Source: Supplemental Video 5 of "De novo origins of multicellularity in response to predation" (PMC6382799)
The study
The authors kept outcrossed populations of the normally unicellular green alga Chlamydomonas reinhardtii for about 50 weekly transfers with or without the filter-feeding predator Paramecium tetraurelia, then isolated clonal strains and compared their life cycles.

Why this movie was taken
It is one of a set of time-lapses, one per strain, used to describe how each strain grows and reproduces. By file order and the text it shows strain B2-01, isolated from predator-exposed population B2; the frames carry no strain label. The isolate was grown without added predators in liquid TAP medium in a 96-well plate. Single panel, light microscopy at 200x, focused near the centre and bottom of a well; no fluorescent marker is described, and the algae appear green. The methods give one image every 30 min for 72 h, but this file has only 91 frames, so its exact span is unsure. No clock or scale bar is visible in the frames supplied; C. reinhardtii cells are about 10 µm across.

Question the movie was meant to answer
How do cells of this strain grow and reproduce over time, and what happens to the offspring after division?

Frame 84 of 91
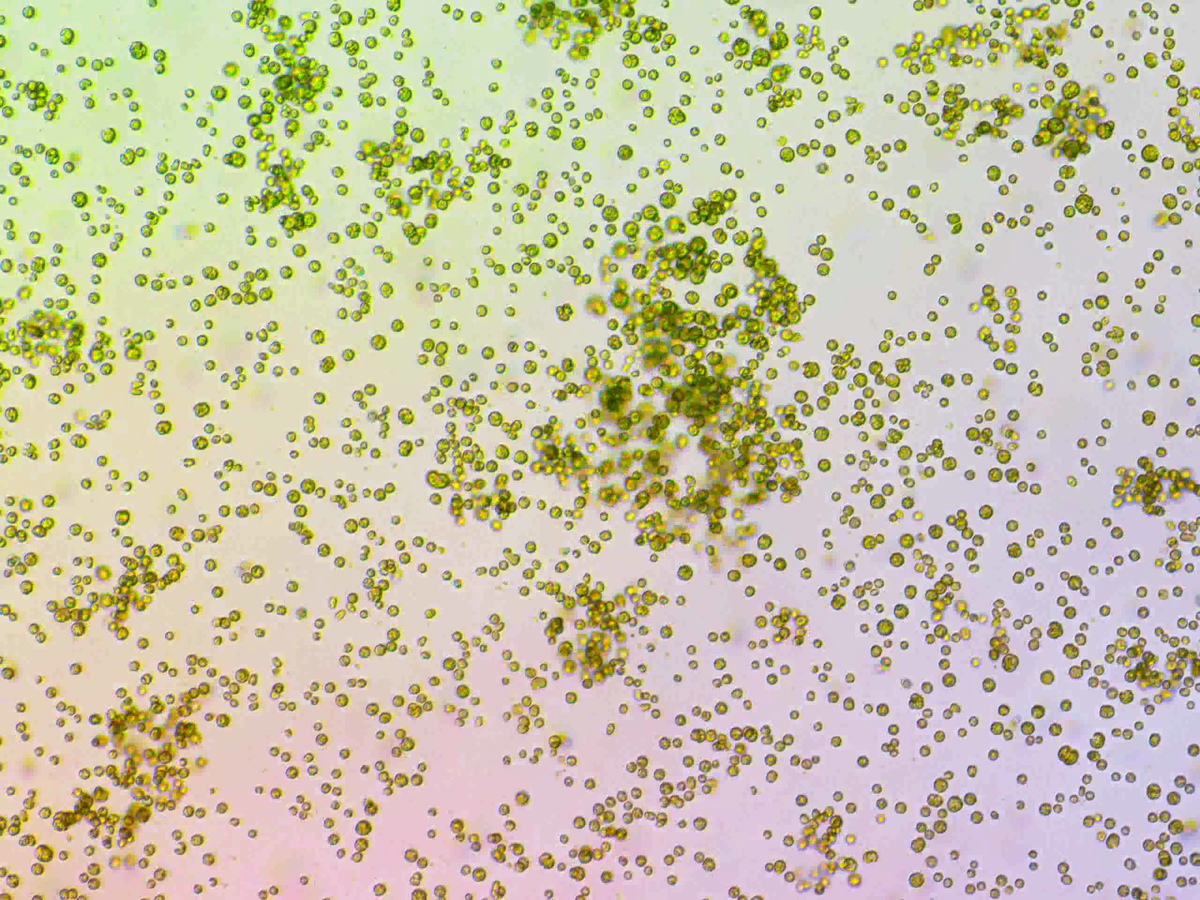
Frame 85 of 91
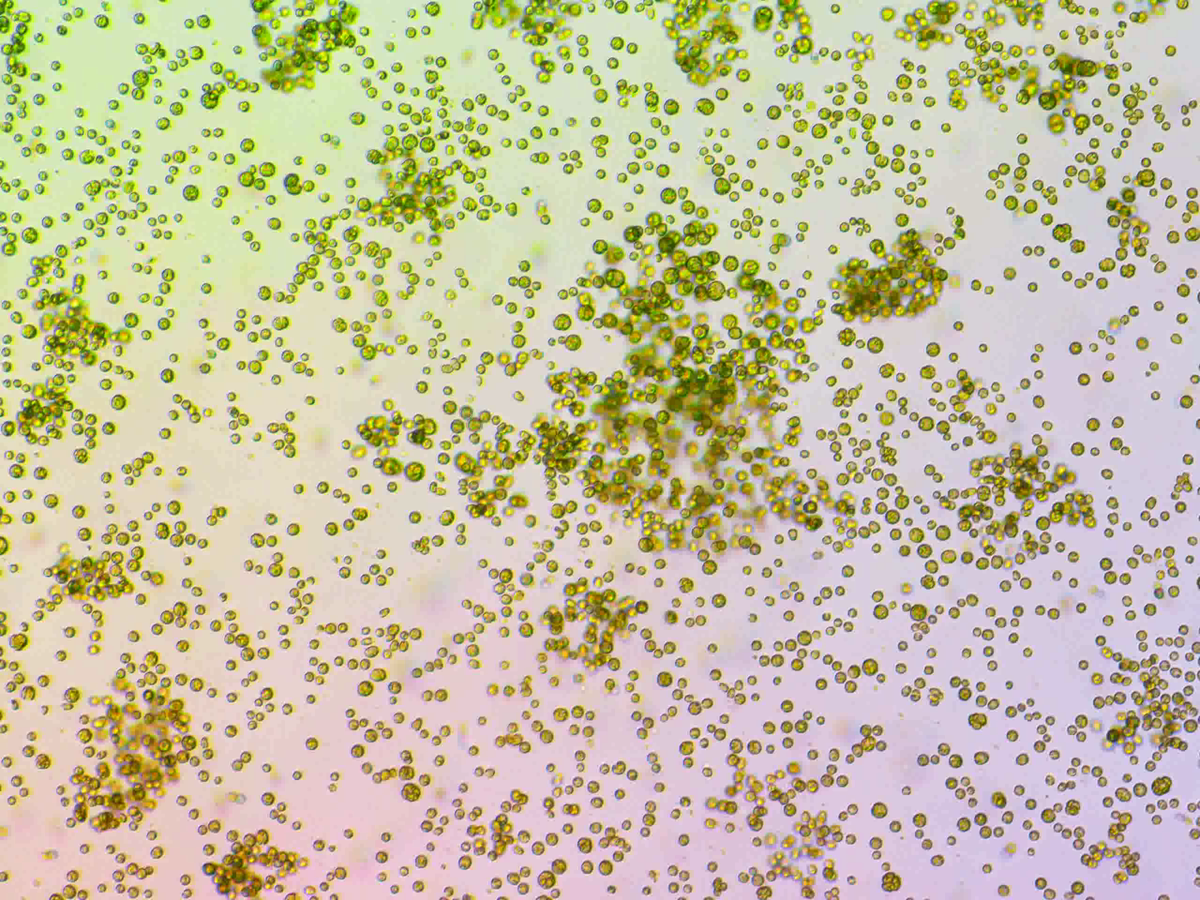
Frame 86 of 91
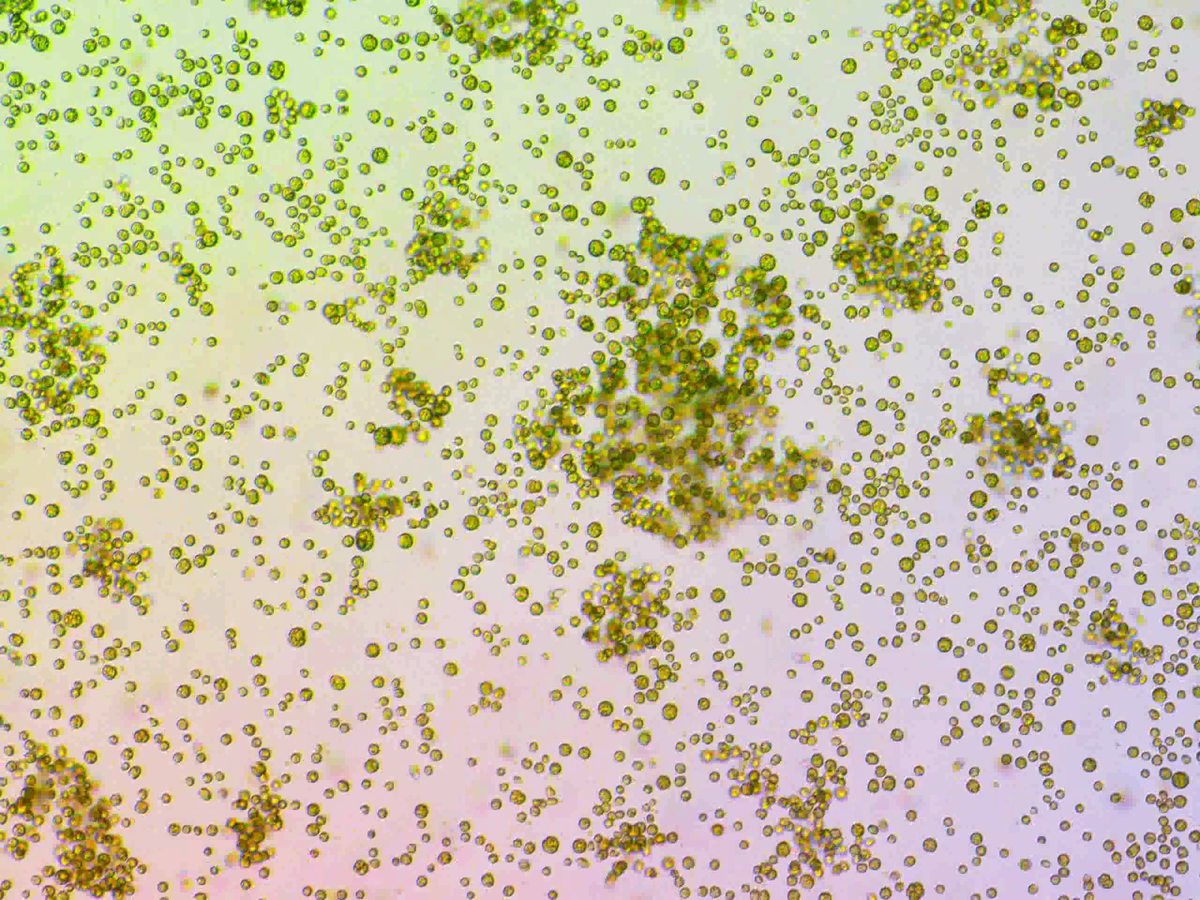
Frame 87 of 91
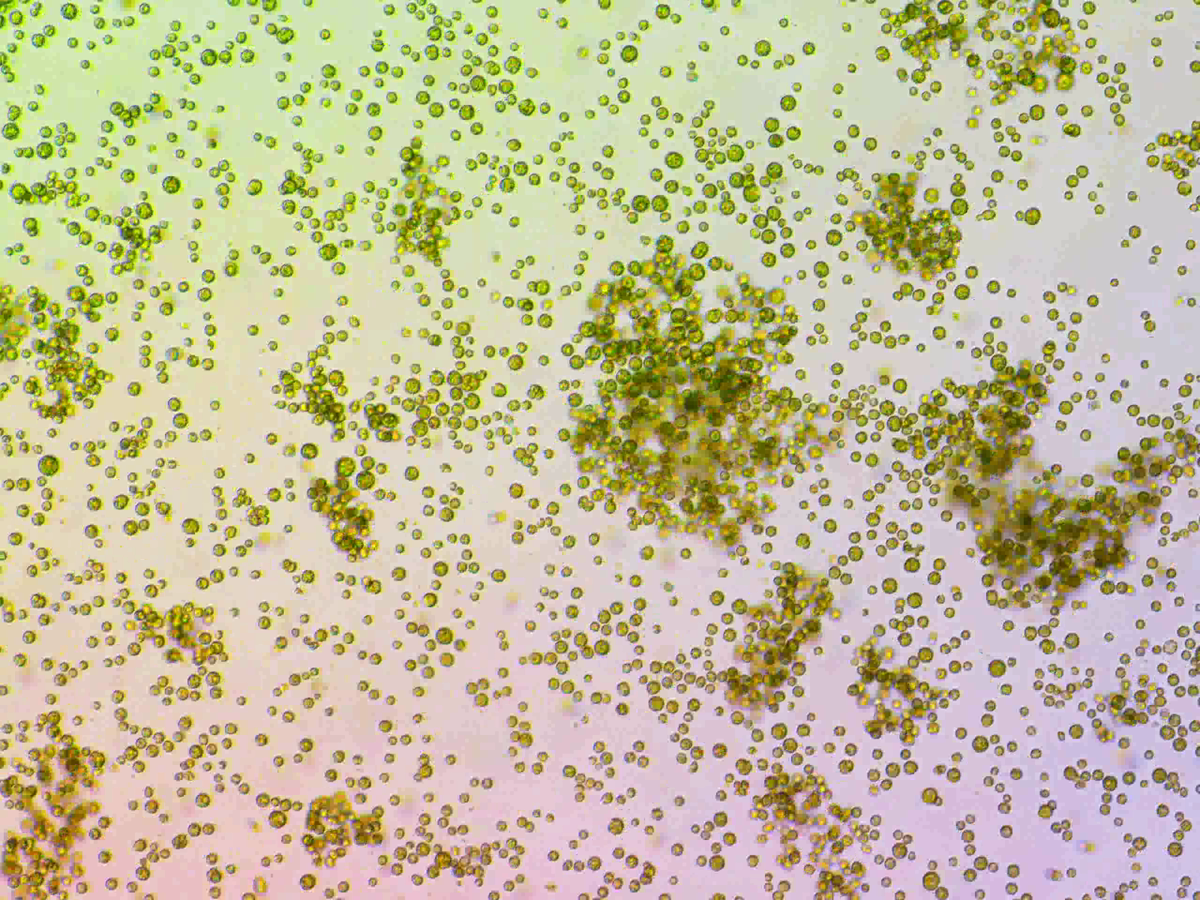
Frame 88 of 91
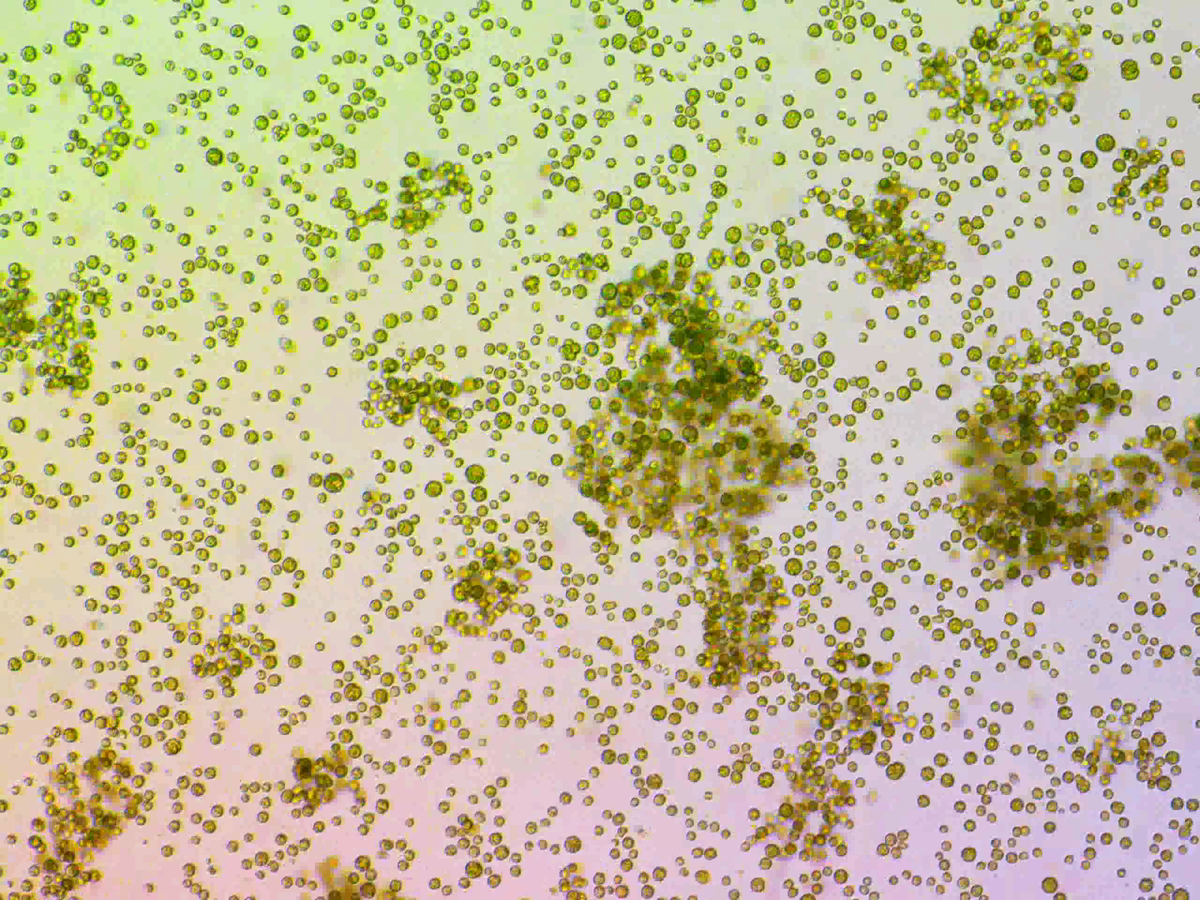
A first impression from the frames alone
Large preformed masses arrive, dock end to end and bend without coming apart. Seen: a compact group of dozens of cells appears beside the colony at frame 85, and a raft of well over a hundred cells at frame 87. The raft then folds from an arc to a C and an L. The central colony gains a tail and foot that stay joined while its body shifts away and back. Fission cannot supply these cells in one interval. Inference: clusters have sticky, flexible contacts, so multicellular masses may be chimeras of several clones and may move as propagules. This is a second route to group formation beside daughter retention. Overlap in depth and shared flow could mimic adhesion.

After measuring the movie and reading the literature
Large algal clumps arrive; one joins a colony
In the last frames of one film of a predator-evolved green alga, four clumps of tens to hundreds of cells appear near a resident colony and one, probably two, come to lie against it, while the other two stay apart; whether they stick, and whether their cells have different ancestors, was not tested.

What cannot be tested comes first: these images have one focal plane, no markers and no applied force, so attachment, contact in depth and mixed ancestry remain open.

B2-01 mostly behaves like an ordinary Chlamydomonas: mother cells divide and release swimmers, while some daughters stay together. For most of the movie the central colony grows in place, as retention predicts. In the last frames masses appear that retention cannot supply. A compact group absent at frame 84 lies beside the colony at 85 and stays to 91. A raft of about 34,000 px, roughly 300 cell areas, is present at the right margin at frame 87, where the largest object one frame earlier was 4,488 px. Entry from outside the field or from above is the simple account.

Docking is rarer than the first reader's title says. Of four masses followed, one (the tail) has a clear gap at frame 87 and contact from 88 to 91; a second (the foot, frame 90) probably joined. The compact group and raft stay apart, and a bridge between raft and colony at 87 is gone at 88. The raft's arc, C and L outlines are real, but it is cut by the image edge throughout, so bending is only apparent. The colony's shift away and back is largely neighbours entering and leaving the outline.

The clumping is not crowding. Dense masses cover 6.5-12% of the field at frames 85-91, at most 0.24% after shuffling, 1.6% in the denser K1-01 control and 0.3% in B5-06. A looser index failed to separate K1-01 from this movie, and shuffling says nothing on how clumps formed. In Video 6 (B5-05) at least three joins by eye persist, while another cluster drifts away. The sampled frames of the other four opened movies show none. Each strain is one well.

Loose attachment of some masses is the best reading, about 55%; overlap with shared flow remains a serious rival, since the masses are blurred and cells cannot be tracked. A propagule role is unsupported: no mass was followed out to found a group.

The paper reports ECM-held aggregations in B2-01 and snaring of swimmers in B5-05. Chimeric aggregation in Chlamydomonas is known through a review. What is left is a small extension: whole masses may join, in B2-01 as in B5-05. Tagged co-cultures imaged in depth would settle it.

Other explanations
1. Overlap in depth plus shared flow, without adhesion (about 35%). For: one focal plane, blurred masses, 2 of 4 masses not docking, and the transient raft-colony bridge. Against: tail contact lasts four frames; Video 6 joins persist for tens of frames, but that is another strain and was scored by eye.

2. Daughter retention alone (about 3% for the arrivals at 85 and 87). For: explains in-place growth before frame 80. Against: about 34,000 px where the largest object was 4,488 px one frame earlier.

3. Heaping of settled cells at high density (about 5%). For: cover rises 0.155 to 0.319 over frames 80-85, probably influx or settling; dense K1-01 has small dense patches up to 3,542 px. Against: those are about ten times smaller than the raft.

4. Stage, splice or focus artefact (about 2%). Against: colony stays near (690,400) at 84-87 while new masses appear.

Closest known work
Nearest opened: PMC6382799 (source): same movie and strain; ECM-held aggregations in B2-01, chimeric snaring of swimmers in B5-05, adhesion among colonies mentioned generally. Left as new: apparent joining of preformed masses in B2-01 (1 clear event, 1 probable) and in B5-05 (at least 3 by eye).

PMC6912462 (review, opened, passages): aggregates of tens to thousands of cells in ECM; cites Sathe & Durand 2016, with Peranema-induced aggregates mixing strains and mixing stained with unstained cells. Same: chimeric aggregation. Differs: predator- or stress-induced; cluster joining not described in passages read. Sathe & Durand was not opened.

PMC5790280 (opened, word search only): no match for aggregation, merging or these strain names.

PMC5465372 (search abstract only, not opened): yeast clonal clusters then reversibly assemble into groups; closest in concept.

PMC9614484: not in the open collection.

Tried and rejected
Global phase correlation from frame 85 on gave meaningless shifts. Tile tracking works early (peak 0.61 at frame 30; 0.86 in Video 6 frame 33) but fails late (about 0.2), so local flow could not be measured. A loose cluster index also rose in dense K1-01 (0.44 at frame 91, against 0.43 in the main movie), so it did not separate them; it was replaced by a stricter dense-mass measure with a shuffle null, chosen after seeing that failure. Colony centroid motion was dropped as an outline effect. Adhesion, depth contact and ancestry could not be tested.

